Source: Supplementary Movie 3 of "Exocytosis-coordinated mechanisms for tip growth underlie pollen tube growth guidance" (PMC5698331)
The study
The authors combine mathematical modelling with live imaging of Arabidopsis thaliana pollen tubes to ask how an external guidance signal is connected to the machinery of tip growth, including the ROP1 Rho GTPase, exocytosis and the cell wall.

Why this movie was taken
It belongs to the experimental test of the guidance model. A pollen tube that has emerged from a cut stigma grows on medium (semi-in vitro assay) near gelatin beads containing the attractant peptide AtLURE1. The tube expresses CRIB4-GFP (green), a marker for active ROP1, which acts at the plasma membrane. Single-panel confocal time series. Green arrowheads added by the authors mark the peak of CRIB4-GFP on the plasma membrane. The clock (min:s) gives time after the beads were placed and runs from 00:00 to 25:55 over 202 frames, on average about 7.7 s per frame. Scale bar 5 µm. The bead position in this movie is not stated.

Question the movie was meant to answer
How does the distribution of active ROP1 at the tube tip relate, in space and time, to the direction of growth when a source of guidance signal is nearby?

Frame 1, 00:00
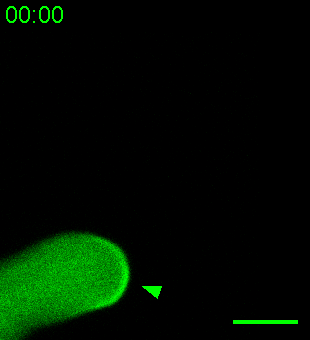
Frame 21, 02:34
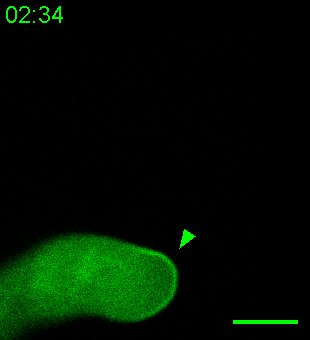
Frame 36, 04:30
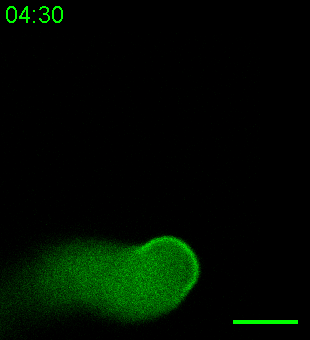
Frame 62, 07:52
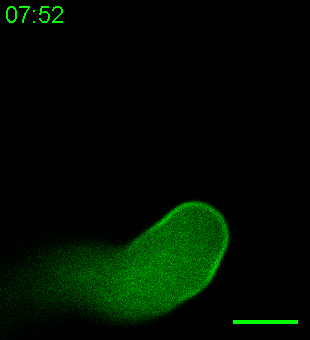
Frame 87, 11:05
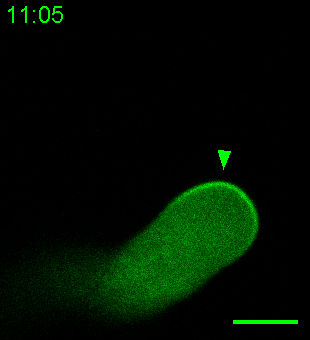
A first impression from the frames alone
Turning is stepwise: the tube seems to choose a new side once per build-and-burst cycle. Seen: each rebuilt cap is off-centre and the next bulge emerges on that side: right (frame 1), left (21-23 then 29), left (41-46), right (62-64 then 69), left (104-110 then 115), left (138-144 then 150), right (173-190 then 196). Between bulges the axis mostly just extends. Inference: an external gradient may be effectively read while the cap is rebuilding from a low state, when small biases can decide where positive feedback wins, and be largely ignored once a domain is established. This would be pulsed sampling of the signal, unlike the smooth tracking of a cap that continuously follows a source. The last reversal (frames 161-186) is more gradual and may be an exception.

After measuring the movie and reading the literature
Off-centre ROP1 cap leads turning, without cycle-locked steps
In the one pollen tube filmed, the patch of active ROP1 shifts to one side about half a minute before growth bends that way, but only 6 of 18 fade-and-rebuild cycles show more turning during the rebuild, so the idea that the tube picks a new side once per rebuild is not supported.

The test that would decide the claim, a guidance cue given at known phases in many tubes, cannot be run: there is one tube, no bead position in the movie and no control without LURE. The test that can be run came out against it.

What is seen is this. The bright cap of active ROP1 is often off-centre, and growth then goes to the bright side. In the first reader's seven episodes the sign agrees 7 of 7 times. Over all frames the cap best matches growth direction 31-46 s later, with 84% sign agreement over five frames when the cap is over 10 degrees off axis. With strict time gaps the link weakens (r=0.30, p=0.10; r=0.20, p=0.16), so the lead is short. It is the authors' own conclusion (Fig. 3d, text).

The added claim is timing: one choice per rebuild, straight growth between. Growth turned more during cap rise than cap fall in only 6 of 18 cycles, and cap direction itself moved more during the rise in 6 of 18. Turning rates in the four cycle quarters are 17.9, 20.4, 21.3 and 17.7 degrees per minute, p=0.77, stable across thresholds. Synthetic tubes turning only during the rise were detected in 4 of 4 runs, smooth ones in 0 of 2. The straight run at frames 113-132 spans two cap peaks, and the largest turn, frames 158-181, passes through two without stopping. Some cycles, such as 98-114, do fit the staircase; they are the minority.

Full locking to rebuilding is therefore ruled out for this tube. A bias of about twofold or less is not: power was 0.57 at twofold, and lower below that. Two results speak against a complete absence of coupling. Turning is faster when growth is slow (28.5 against 15.4 degrees per minute; r=-0.36, p=0.038), and in one of three filter bands cap direction moves fastest in the late fall (p=0.006; others 0.09 and 0.21). Both are uncorrected, and direction is noisiest when growth is slow or the cap dim. The first fits the paper's remark that tubes slow before turning.

Cause is untested. Neither reading of an external gradient nor the exocytosis link can be judged here, and both other movies are simulations. Searching by losing and rebuilding a polarity patch is known in mating fission yeast; this movie does not show it. What is new is one negative measurement in one tube.

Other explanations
1. Pulsed sampling during rebuilding (first reader). The decisive test, a cue at defined phases in many tubes, cannot be run. For: some cycles fit, e.g. frames 98-114 turn +41 deg in rise, +7 in fall. Against: 6 of 18 cycles for growth and 6 of 18 for cap direction. All-in-rise locking is ruled out for this tube (4 of 4 synthetic runs detected). Intermediate strengths were only tested without pipeline smoothing: power 0.98-1.0 at 3-4x, 0.57 at 2x, 0.18 at 1.5x, so a weak bias stays open. About 6%.
2. Turning linked to slow growth. For: 28.5, 19.6, 15.4 deg/min in low, middle, high growth tertiles; r=-0.36, p=0.038; detrended r=-0.26, p=0.033; paper reports slowdown before turning. Against: uncorrected for several tests; slow component alone p=0.16; growth-phase tests not significant; direction noisier at low speed. About 35%.
3. Cap direction shifts while the cap collapses. For: p=0.006 in one band, 12 of 18 cycles. Against: p=0.09 and 0.21 in the others; direction is poorly defined when the cap is dim. About 15%.
4. Wandering unrelated to LURE. Fig. 3d puts the bead upper left for what looks like this tube, yet it later turns right. About 35% for the later part.
5. Projection artefact: affects the late reversal; about 10% as the main cause.

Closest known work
Nearest: PMC5698331 (source, opened): same tube movie, same cap-before-turn result; what is left as new is only the negative cycle-phase measurement in one tube.
PMC6070293 (opened, passages): fission yeast mating patch disappears and reappears elsewhere to search; budding yeast patch wanders. Nearest case of the proposed mechanism; different organism, not shown here.
PMC5853864 (opened, passages): steady, arrested and oscillating growth in Arabidopsis tubes; no turning phase in passages read.
PMC6092427 (opened, passages): lily pulses, period 39 +/- 18 s, wavelength 6.3 um; not steering.
PMC4107278 (opened, passages): transverse tip oscillations in tobacco at frequencies similar to axial ones; no guidance cue.
PMC6630365 (opened, passages): review; no turning-phase result in passages read.
Hwang et al. 2005 on oscillatory ROP activation: seen only in reference lists; the id I tried was not readable.

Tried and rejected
Cap phase against growth heading: three velocity windows, three bands, three thresholds, no locking. Cap heading against cap phase: p=0.09, 0.006, 0.21, excess in late fall rather than rebuild; not accepted because band-dependent and poorly measured when dim, but reported. Synthetic staircase and smooth tubes as controls. Slow-growth coupling kept only as a weak lead. Cue-phase response, other tubes and no-LURE control: no data to test.

